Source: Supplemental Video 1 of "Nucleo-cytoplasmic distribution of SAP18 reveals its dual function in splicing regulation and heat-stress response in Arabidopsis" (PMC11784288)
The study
The authors ask what SAP18, a small protein known from gene-silencing and splicing complexes, does in Arabidopsis. They identify its binding partners, study mutants, and image the GFP-tagged protein under normal and stress conditions.

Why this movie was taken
It belongs to the experiments on SAP18 location and heat shock. Arabidopsis SAP18-GFP was transiently expressed from the 35S promoter in leaf epidermal cells of Nicotiana benthamiana and imaged by confocal microscopy about 48 h after infiltration. Heat shock in these leaf experiments was 42°C for 2 h immediately before imaging; controls were not heated. Green is SAP18-GFP, the only marker; single panel. No clock, scale bar or treatment label is visible in the two frames available. Not stated: the frame interval, whether frames are successive times or optical sections (z-stacks in the study used 1 µm steps), and whether unheated and heated cells both appear or the field changes.

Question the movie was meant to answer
Where is SAP18-GFP in these cells, how is its signal distributed in the cytoplasm, and does this differ with heat shock?

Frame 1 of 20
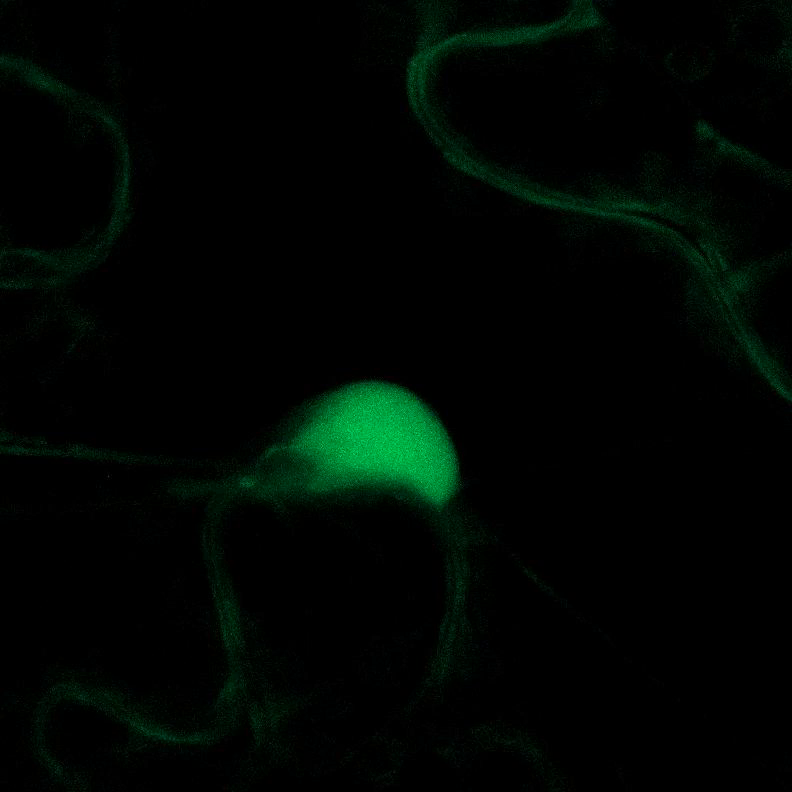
These are leaf pavement cells, interlocking cells mostly filled by a vacuole that presses the cytoplasm into a thin layer against the wall, with strands linking that layer to the nucleus. They are making SAP18-GFP from the strong 35S promoter. SAP18 is known from nuclear complexes that silence genes (with histone deacetylases) and influence splicing (the ASAP complex), so a large nuclear pool is expected. The fusion, at roughly 45 kDa, may also leak slowly through nuclear pores, and overexpression could enlarge the cytoplasmic pool. Heat shock makes many plant cells gather stalled mRNAs and proteins into cytoplasmic granules; the experiment asks whether SAP18 joins such bodies.

Here SAP18-GFP is concentrated in one smooth, domed body, most probably the nucleus. Its hollow face follows the rounded outline of a neighbour's lobe, whose cytoplasm-lined sides run on from both ends of the nucleus, so the nucleus is probably pressed onto that wall. Its signal is nearly even and below saturation, with no nucleolar gap in this plane. A much weaker pool lines the cell edges, where paired lines are probably the cytoplasm of neighbours on either side of their shared wall, and runs along thin strands; the vacuoles are empty. A dim, rimmed pocket beside the nucleus may be cytoplasm around an excluded organelle. The cytoplasmic signal is mostly diffuse. One small bright spot where strands meet the nucleus could be a granule or just thicker cytoplasm, and the frame alone does not reveal whether this cell was heated.

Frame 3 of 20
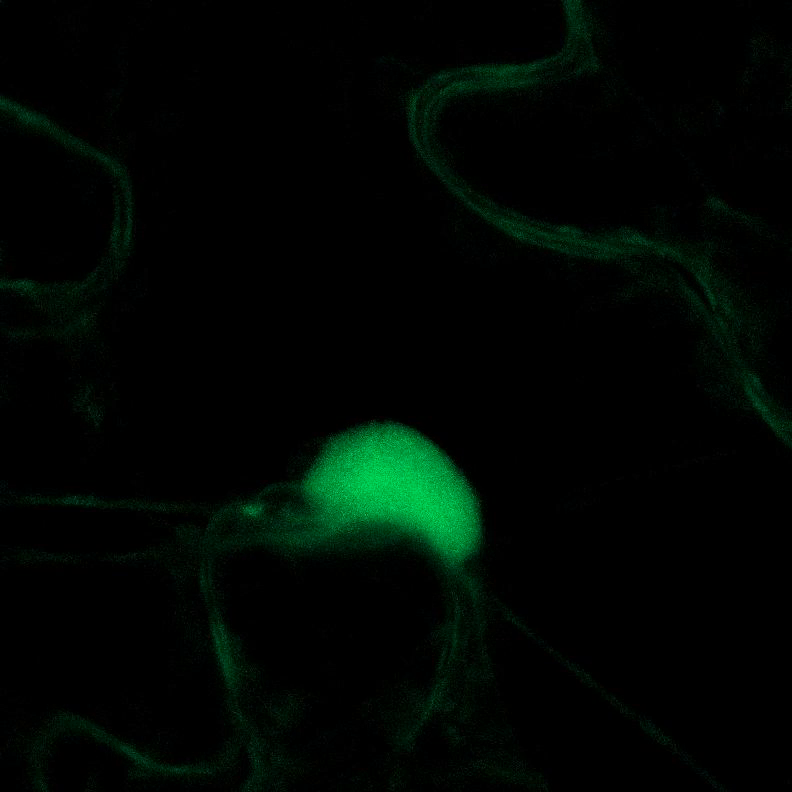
SAP18-GFP keeps the same partition over this interval: a strong, even nuclear pool and a weak, mostly diffuse cytoplasmic one, with no sign of net export or spreading granules. Nucleus and cell edges shift largely together, so most of the displacement is tissue drift. In the latest frame the wall layers of separate cells are doubled sideways, which suggests the tissue jumped while that image was being collected. The broader nucleus and the extra parallel lines there therefore do not show that the nucleus moved or changed shape.

The cytoplasmic limbs below the nucleus run on from both its ends in all three frames, which supports a nucleus seated on the wall of a neighbour's lobe.

A thin strand running from near the nucleus across the vacuole becomes clearer, with small thickenings. Streaming could feed cytoplasm into it, but a focal change would also reveal it. The bright spot stays beside the excluded pocket in all three frames, favouring an anchored body or cytoplasmic junction over a freely streaming granule.

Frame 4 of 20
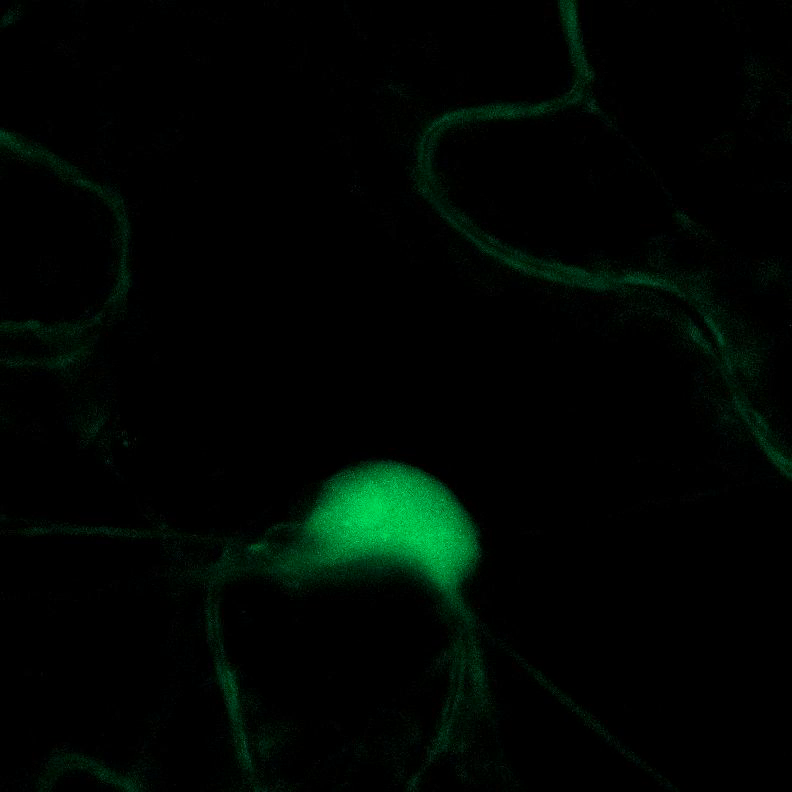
SAP18-GFP stays mainly nuclear, and the cell shows no clear redistribution over this interval. Nucleus, strand junction and neighbouring walls shift together by nearly the same distance, so the tissue drifted and the nucleus was not carried through the cell. Its interior looks slightly less even, with a subtly brighter patch off-centre. That might reflect local nuclear enrichment, but a change of plane through a thick nucleus would do the same.

The cytoplasm at the nucleus's tapered end now runs more continuously into the layers along the neighbouring lobe, as expected if the nucleus sits within the peripheral cytoplasm. The spot beside the excluded pocket keeps its place but becomes dimmer and more drawn out. This fits a cytoplasmic junction, or a body leaving focus, better than a growing granule. A few faint specks appear in the cytoplasm to the far side of the pocket, too weak to call granules; streaming or focus could explain them.

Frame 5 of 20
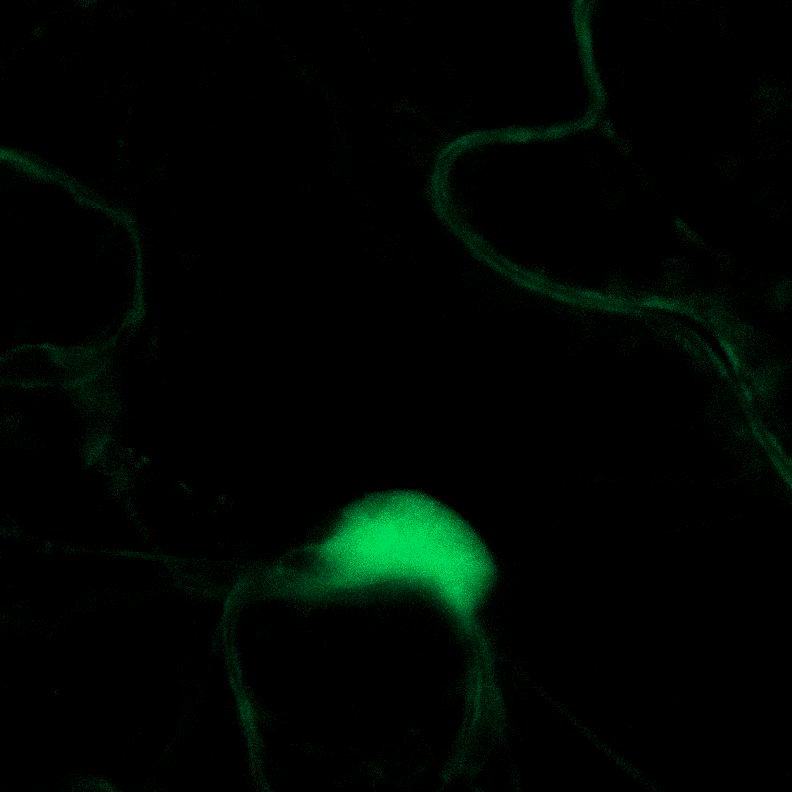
SAP18-GFP remains mostly nuclear, with no sign that the nuclear pool is emptying into the cytoplasm. The centre of the nucleus looks brighter and its shoulder beside the excluded pocket is cut away more steeply, while walls and nucleus again move together by nearly the same amount. A new optical section through a thick, curved nucleus would explain this without import or a real shape change, especially as distant strands fade and the neighbouring lobe's cytoplasmic layers separate at the same time.

The bright spot beside the pocket is no longer distinct, while the pocket keeps its rim. This weakens my earlier case for an anchored body: the spot has left the plane, moved or dispersed. The faint specks between the neighbouring lobe and the nucleus are more numerous and spread closer to the nucleus. They could be small cytoplasmic bodies or bits of a thin strand crossing the plane; only tracking them can show whether they stream.

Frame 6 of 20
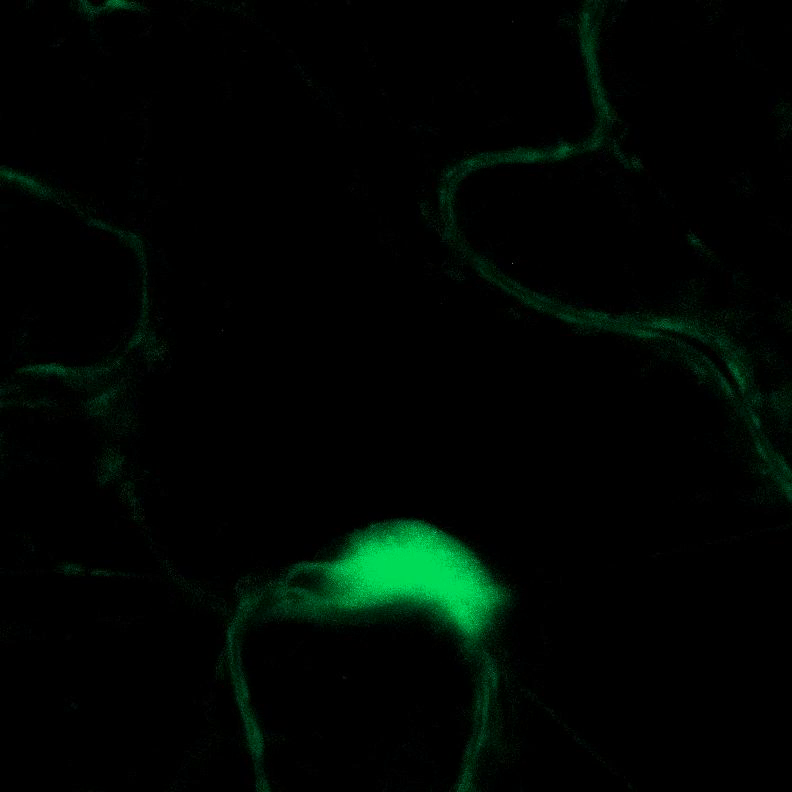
SAP18-GFP stays concentrated in the nucleus, while a bright patch stands out in the cytoplasm lining the near edge of the far lobe. Close to the cell junction that layer brightens by about half in one step, and a broader swelling beside it brightens slightly, while the film between them hardly changes. Local gathering of SAP18 would do this, but so would a thicker, organelle-packed stretch of cytoplasm coming into the plane.

The nucleus now looks more crescent-shaped, hugging the neighbour's lobe, and its bright centre has broadened to a flat plateau. As its margins soften, the limbs of that lobe sharpen, so a deeper or shallower section through the nucleus remains likelier than protein import. The plateau is at the top of the display range, which hides fine differences inside the nucleus.

The excluded pocket has a crisper rim, with what may be a second, smaller pocket beneath it. Thin cytoplasm seems to wrap around organelles or small vacuolar spaces here, but the marker cannot identify them.

Most of the specks have gone, while the faint strand that ran beside them now reaches the junction near the nucleus. The specks lay to one side of this strand, so they are probably not fragments of it; they left the plane, moved or dispersed. Short thickenings on another strand could be streaming cytoplasm, though their direction cannot be read from one step.

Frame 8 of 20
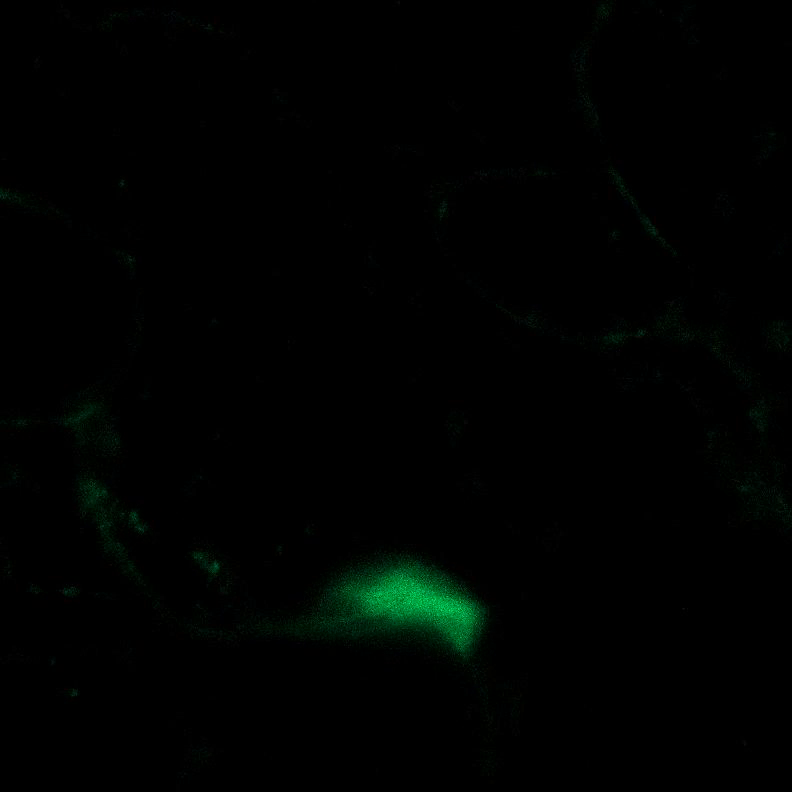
SAP18-GFP remains mainly nuclear, and the sharp dimming between the last two frames is unlikely to mean protein loss. Nucleus and wall-lining cytoplasm fade together in several cells and the whole field jumps sideways against its earlier drift at the same step, yet the strand curving from the neighbouring lobe toward the nucleus keeps its brightness and another across the far cell becomes clearer. Bleaching or degradation would not spare strands, so a new optical section through disturbed tissue is likelier. With the nucleus no longer near saturation, its signal grades smoothly toward the edges, with no distinct speckles or nucleolar gap in this plane. The excluded pocket has gone from view, and a cytoplasmic tail now joins the nucleus to the curved strand.

Just before the dimming, the patch on the near edge of the far lobe brightened further and a second one sharpened beside it, while the film between them thinned; both then faded with the wall layer. The cytoplasm there was therefore already uneven before this change of plane.

Two irregular clumps appeared beside the curved strand one frame ago, near where specks lay earlier, and have stayed close to their places, which argues against rapid streaming. They lie off the strand and could be separate bodies. Cytoplasm around organelles would look similar, and neither reading shows a heat response.

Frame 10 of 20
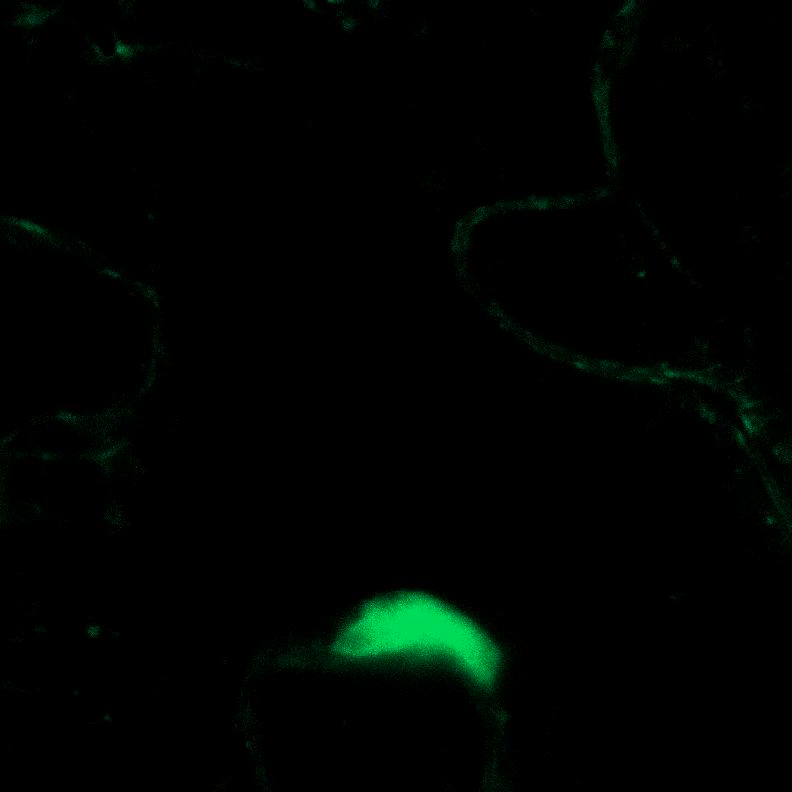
SAP18-GFP remains mainly nuclear, and the nucleus regains its brightness, which shows that the earlier dimming was not bleaching or degradation. As it brightens stepwise to saturation at its centre, its edge sharpens, the wall-lining cytoplasm of several cells sharpens too, and the curved strand and two clumps fade out. New synthesis or import would not do all this together, so the section has probably moved again. It has not returned fully to its earlier level: the nuclear profile is about a third smaller than before the dimming, the excluded pocket is still missing, and the wall layers are weaker and flecked. This bright-dim-bright course fits repeated imaging with changing focus better than a simple one-way z-stack.

The nucleus again hugs the neighbour's lobe, with both cytoplasmic limbs faintly back. A dimmer patch at its tapered end could be a nucleolus with less SAP18 or an organelle indenting it.

Short flecks now line the wall near the far cell junction, and an isolated spot in the far lobe shifts about as much as the tissue, so it is not streaming fast. These could be granules or cytoplasm thickened around organelles; without a known treatment, they do not show a heat response.

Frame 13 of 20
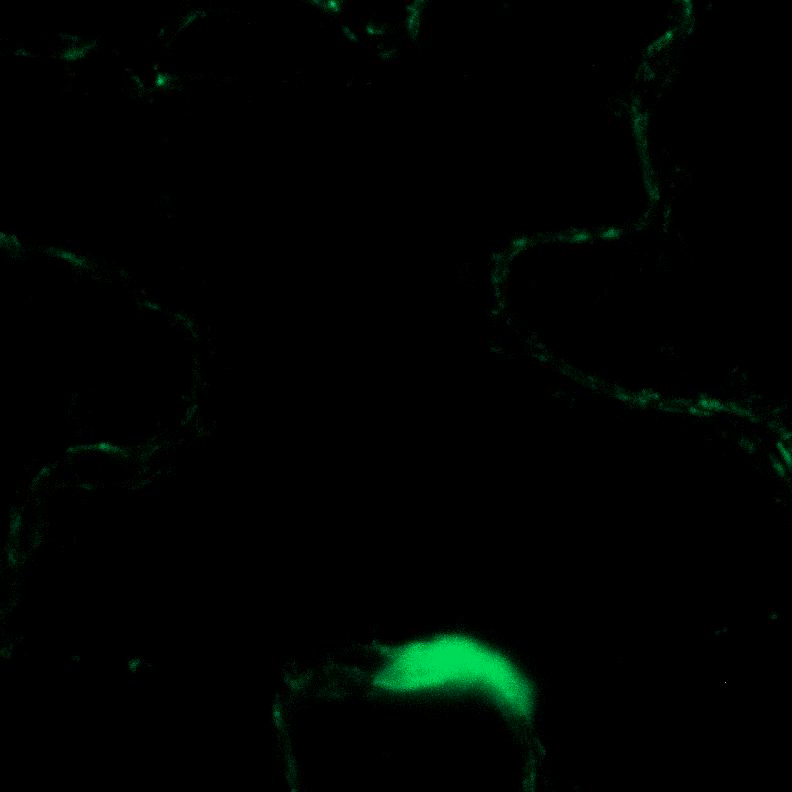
SAP18-GFP stays mainly nuclear, while its weaker cytoplasmic pool along the walls now looks more beaded. On the near edge of the far lobe, two patches brighten strongly again and a third marks the bend, while the film between them stays dim. The two strong patches have nearly the same separation as the pair that sharpened there before the nucleus dimmed, and they hold it over the last steps. They are thus probably the same structures coming back into view, not beads newly assembled, and they are not streaming quickly. They could be SAP18-containing bodies. Equally, the cytoplasm of N. benthamiana lower leaf epidermis averages only about 100 nm thick away from organelles (PMC11094753), so a diffuse protein would pool beside organelles and look beaded. The strand across that lobe and its isolated spot fade over the same steps, which supports a change of plane. The small spot off to the side of the nucleus persists and shifts about as much as the tissue, as an anchored body would.

The dim patch at the nucleus's tapered end opens into a notch, with cytoplasmic wisps reaching out beside it. This makes my nucleolus suggestion less likely; an organelle or small vacuolar space pressed against the nucleus fits better. Nothing here shows SAP18 leaving the nucleus.

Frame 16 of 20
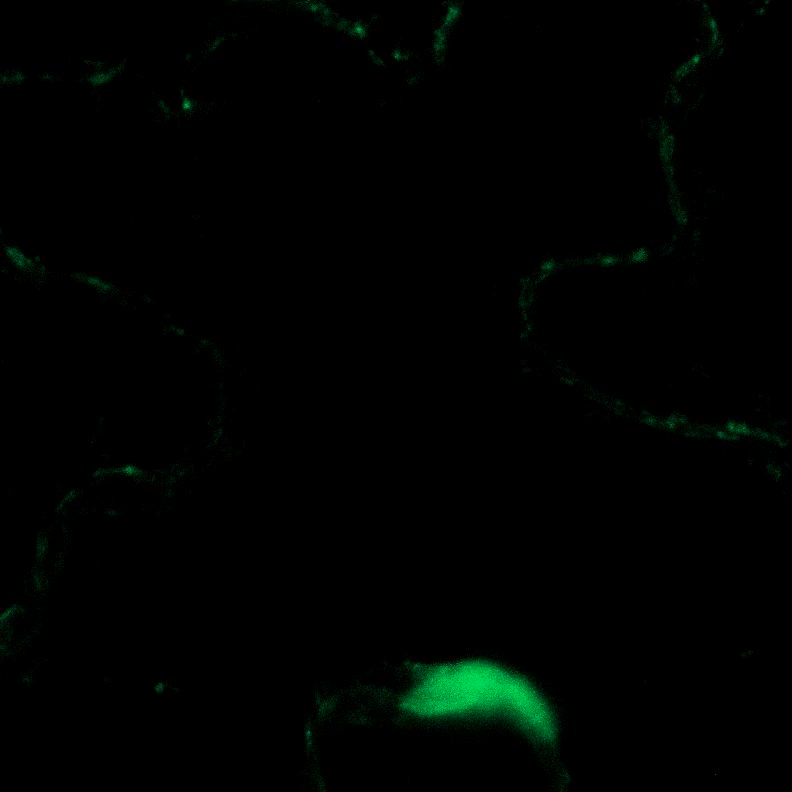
SAP18-GFP keeps its strong nuclear pool, while the beads in the wall-lining cytoplasm prove stable. The three bright patches along the near edge of the far lobe keep almost exactly the same spacing, and those patches, the clumps toward the cell junction, the small spot beside the nucleus and the nucleus itself all shift by nearly the same amount. These patches are therefore held in the cortical cytoplasm and are not visibly streaming. Their persistence makes passing focus flicker a weak explanation. Anchored SAP18-containing bodies would fit, but so would stationary cytoplasm squeezed between organelles.

A bright spot in a cell on the far side of the field briefly appears double, but a wall layer in another cell doubles sideways by the same distance in that frame. The tissue therefore probably jumped while the image was collected, and the spot did not divide or gain a moving neighbour.

The nucleus dims slightly and its interior looks less flat, while the neighbouring lobe's cytoplasm also weakens. A focal change or mild bleaching is likelier than export, because no cytoplasmic pool rises in return.

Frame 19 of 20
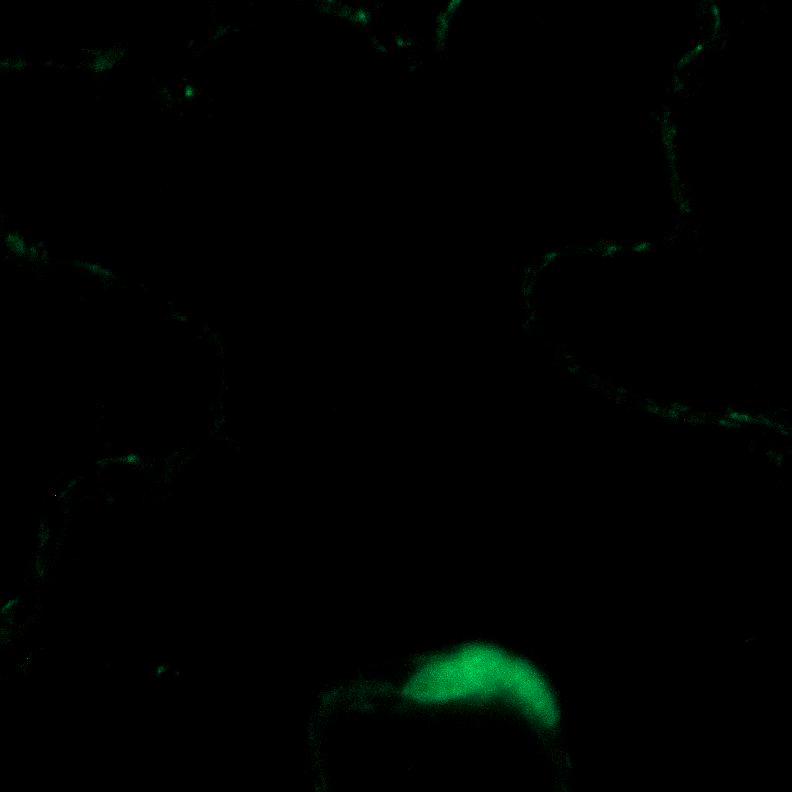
SAP18-GFP holds its partition: the nucleus keeps most of the protein, and the wall-lining cytoplasm remains weak and patchy. Nucleus and peripheral cytoplasm of several cells dim gradually together, the nucleus by about a sixth. Export should brighten the cytoplasm instead. The nucleus keeps almost the same outline apart from its tapered end while it fades, so bleaching is at least as likely as a slow shift of plane.

The notch at that end closes to a smoother edge, and the cytoplasm leading to the neighbouring lobe's limb becomes a broader, more even band. This fits an organelle or small vacuolar space leaving the section, though the organelle could also have moved away.

The three patches along the far lobe keep nearly the same spacing, and the small spot beside the nucleus shifts roughly with it, so both still look anchored. The tissue has reversed its drift, and the patches shift only about three-quarters as far as the nucleus, so it is not moving as one rigid sheet as I implied earlier; slight leaf deformation or a slanting wall crossing a new plane could explain this. The patches neither grow nor multiply, and without a known treatment they cannot be called heat-induced granules.

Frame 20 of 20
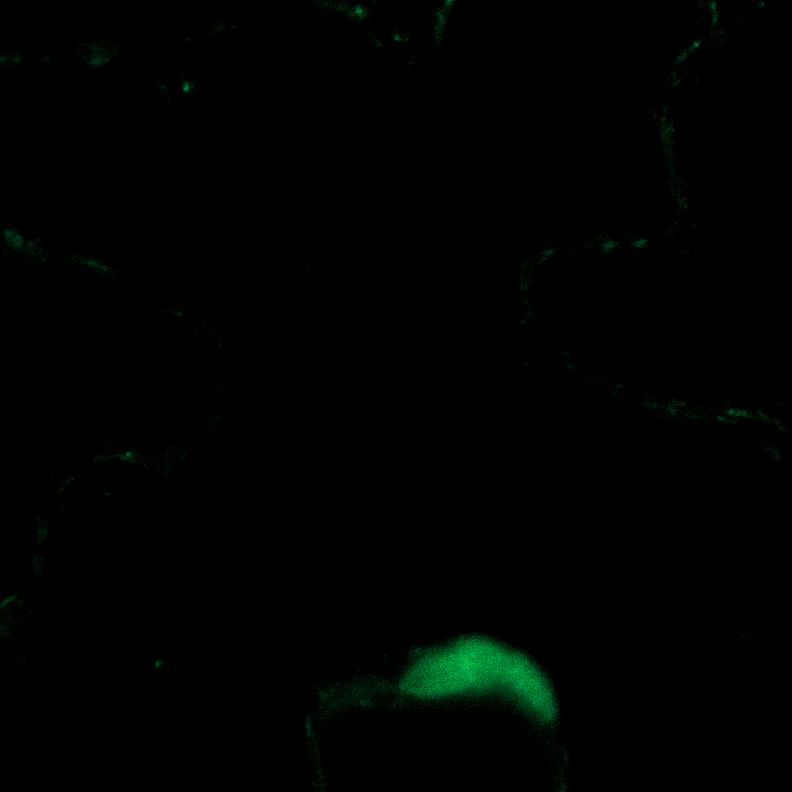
SAP18-GFP ends the movie partitioned as it began, with a dominant pool in the probable nucleus and a thin, patchy pool in the peripheral cytoplasm. The nucleus dims slightly again and the patches along the far lobe dim with it, while the cytoplasmic band at the tapered end merely holds its level and looks more grainy. Export would raise that band or the distant cytoplasm, and neither rises, so bleaching or a small change of plane is likelier. A patch brightens at the bend of one limb of the neighbouring lobe while the other limb does not, which points to a local structure entering the section.

The three patches along the far lobe again keep their spacing, and the spot beside the nucleus moves with it, so neither streams visibly. The patches again shift less than the nucleus, supporting slight tissue deformation or tilt.

The movie therefore shows nuclear enrichment and persistent cortical patches. Whether those are SAP18-containing bodies needs a granule marker, and whether heat causes them needs an unheated comparison, because the same cells stay in view throughout.

